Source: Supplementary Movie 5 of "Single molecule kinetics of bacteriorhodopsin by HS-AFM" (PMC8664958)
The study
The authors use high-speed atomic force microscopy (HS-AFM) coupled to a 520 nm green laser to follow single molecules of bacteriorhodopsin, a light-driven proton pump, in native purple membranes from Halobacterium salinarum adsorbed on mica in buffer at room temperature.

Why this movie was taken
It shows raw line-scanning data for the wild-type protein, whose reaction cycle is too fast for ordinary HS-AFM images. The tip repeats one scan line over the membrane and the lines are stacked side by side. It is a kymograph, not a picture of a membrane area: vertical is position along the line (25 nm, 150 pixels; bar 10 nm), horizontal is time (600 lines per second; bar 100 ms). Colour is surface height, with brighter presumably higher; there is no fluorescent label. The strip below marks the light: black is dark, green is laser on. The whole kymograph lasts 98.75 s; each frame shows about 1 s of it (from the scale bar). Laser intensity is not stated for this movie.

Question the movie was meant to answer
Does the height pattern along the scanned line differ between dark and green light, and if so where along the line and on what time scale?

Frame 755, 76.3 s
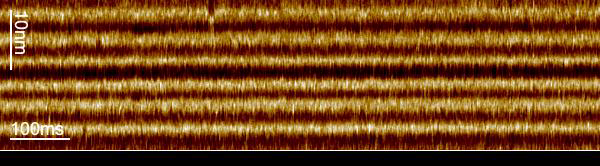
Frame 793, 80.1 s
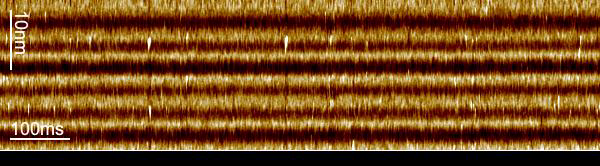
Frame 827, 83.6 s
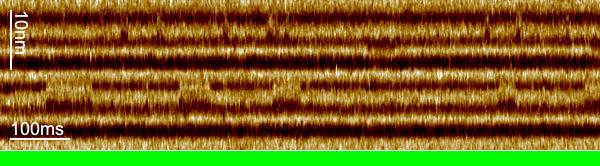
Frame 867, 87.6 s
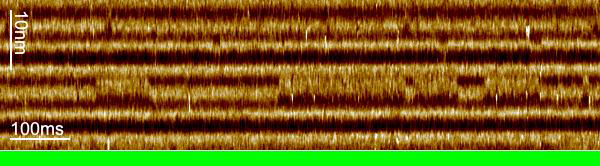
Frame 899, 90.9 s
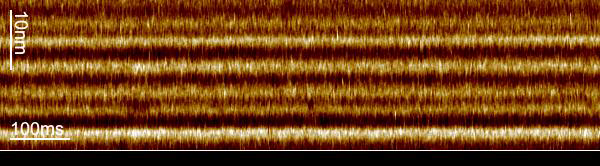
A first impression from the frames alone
Openings come in bursts separated by closures of only about 10-40 ms, then long silences. Frames: in the 84.6 s panel the protrusion is open for most of a stretch of about half a second, broken by closures of roughly 10, 20 and 40 ms; near 85 s it rests for almost half a second. A 10 ms closure also interrupts the roughly 300 ms opening near 87 s. The 22.1 s and 56.5 s panels show similar mostly-open stretches. Inference: some reopenings are too prompt for a fixed long reset time, so the gate may reclose within one photocycle, or the molecule may switch between active and quiet modes. My notes judged dwells close to single exponentials, so burst structure needs a formal test.

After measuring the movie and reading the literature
Apparent opening bursts fit random light-driven opening
A single light-driven proton pump does reopen within 10-40 thousandths of a second several times in a row and then rest for almost half a second, but its closed times look like random, memoryless waits, so this movie gives no evidence for separate active and quiet modes.

What cannot be tested comes first: this movie has no intensity series, so it cannot say whether a quick reopening is a new photocycle or reclosing within one.

Bacteriorhodopsin opens a cytoplasmic gate once per pumping cycle. Here an opening is a ridge jumping sideways. The first reader saw openings bunched, with closures of 10-40 ms, then long rests, and suspected reclosing or a switch between active and quiet modes.

The events are real. I rebuilt the kymograph (1, 6), removed drift (11), found the two anticorrelated rows (15) and fitted a two-state model (16). From 83.92 to 84.49 s the gate opens seven times with closures of 23, 3, 42, 10, 37 and 22 ms. A rest of 0.46 s follows, broken by a 2 ms blip. Near 87.1 s a 12 ms closure divides openings of 188 and 75 ms. Distant ridges stay still during short closures, though one neighbouring ridge (row 121) behaves differently in short and long closures (18).

The bunching is not shown to exceed chance. Closed times need no second exponential in 4 of 4 traces at >=6.7 ms; one trace does at >=3.3 ms (17). Neighbouring closed times are uncorrelated and opening counts are no more variable than shuffled data (17, 18, 33). A second closed state worsens BIC in 3 of 3 traces fitted (23). Against this, a run of five short closures has p=0.037-0.054, but was picked after looking (23), and open times prefer two exponentials in 2 of 4 traces at the loose cut-off (17). Simulated mixed closures are found in 93% and modes in 70-85% of runs (CV test, 23), so weak or slow modulation could escape.

One part of the interpretation stands: some reopenings are too prompt for a fixed long reset. In four traces, 66 of 214 closures are shorter than the paper's 37.6 ms. A simulated 37.6 ms lockout with real noise and the same analysis yields about 3; no lockout yields about 63; a threshold method finds 75 of 224 (34). For these traces 37.6 ms is best read as a mean wait. A 16 ms lockout is also disfavoured overall (28 against 1.3), but under the strictest cut-off only in 2 of 4 traces. A slight excess of early reopening (ratio 1.3-1.4, p 0.055-0.115; 33) leaves room for about 5% reclosing.

Much is in print. Fig. 2a,b is, by eye, this light period, with the burst in the inset and ~10 ms events in the caption (10, 12, 25); closed times are fitted with one exponential (38). The abstract and Fig. 4 read like a lockout (3, 36), while the reply to reviewers says 'in average' (37). No test of memory was found in what I read (3-5, 7-9, 13, 14, 37, 40). Movie 4 is too slow (29, 35).

Conclusion: real events, already plotted; the bursts look like ordinary randomness; the useful remainder is the missing dead time.

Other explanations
1. Active/quiet modes: about 4%. For: post hoc run p=0.037-0.054; occupancy variance p=0.10. Against: no serial correlation, Fano below shuffle (17, 18, 23, 33). Weak or slower switching (>2 s) is not excluded by 7.6 s.

2. Flicker within one photocycle, as a minor component: about 10%. For: reopening hazard before 20 ms is 1.32-1.40 times later hazard in 3 of 3 cut-offs, p 0.055-0.115 (33); about 10 excess of 214 events (5%). Against: two-closed-state HMM rejected; its fast state (2-5 ms) is 1-3 lines, where residual autocorrelation is 0.34-0.43 (23). Decisive test (intensity series) not available.

3. Tip or idealisation noise: <2% for closures >=10 ms; lockout simulations with real residuals make at most 3 false short closures per trace (34). Likely for many 1-3 line events.

4. Another trefoil protomer filling the open position: untested. Open dwells here average 40-54 ms in period 3 against the paper's pooled fit of 18.9 ms; unresolved re-entry, substitution, pooling, cut-offs or pH might each explain this.

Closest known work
PMC8664958 (source, opened): nearest; same trace plotted and idealised, pooled single-exponential dwells. Left as new: per-trace tests of memory and of a fixed dead time.

PMC7538599 (Glt_Ph line scanning, passages opened): same method; active and inactive protomers without mode interchange; cites smFRET bursts. Different protein.

PMC10567702 (Bcs1 line scanning, passages opened, 41): single-exponential dwells; 'burst-like' there means subunits of one ring changing together, not runs of openings.

PMC2685002 (bR crystallography, passages opened): steric limits from crystal packing; no single-molecule timing.

Searches found no paper testing bursts in single bR (19-22, 27, 28, 32); PubMed Central open subset only.

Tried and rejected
Upper protomer in periods 2 and 3: poor separation (d' 1.9), excluded. First 2 s of period 1: contrast jump near 17.7 s, excluded. Short dwells: results given at several cut-offs, since 1-2 line events create a fast component (period 2 lower, closed LR 22.7 at >=3.3 ms; 5.2, p=0.10, at >=6.7 ms). Three-state HMMs: rejected by BIC. Run-of-short-closures statistic (p 0.037-0.054): reported but discounted as post hoc. A strict 16.1 ms lockout: excluded pooled, but not in 2 of 4 traces at the strictest cut-off. Light-intensity dependence: not testable.

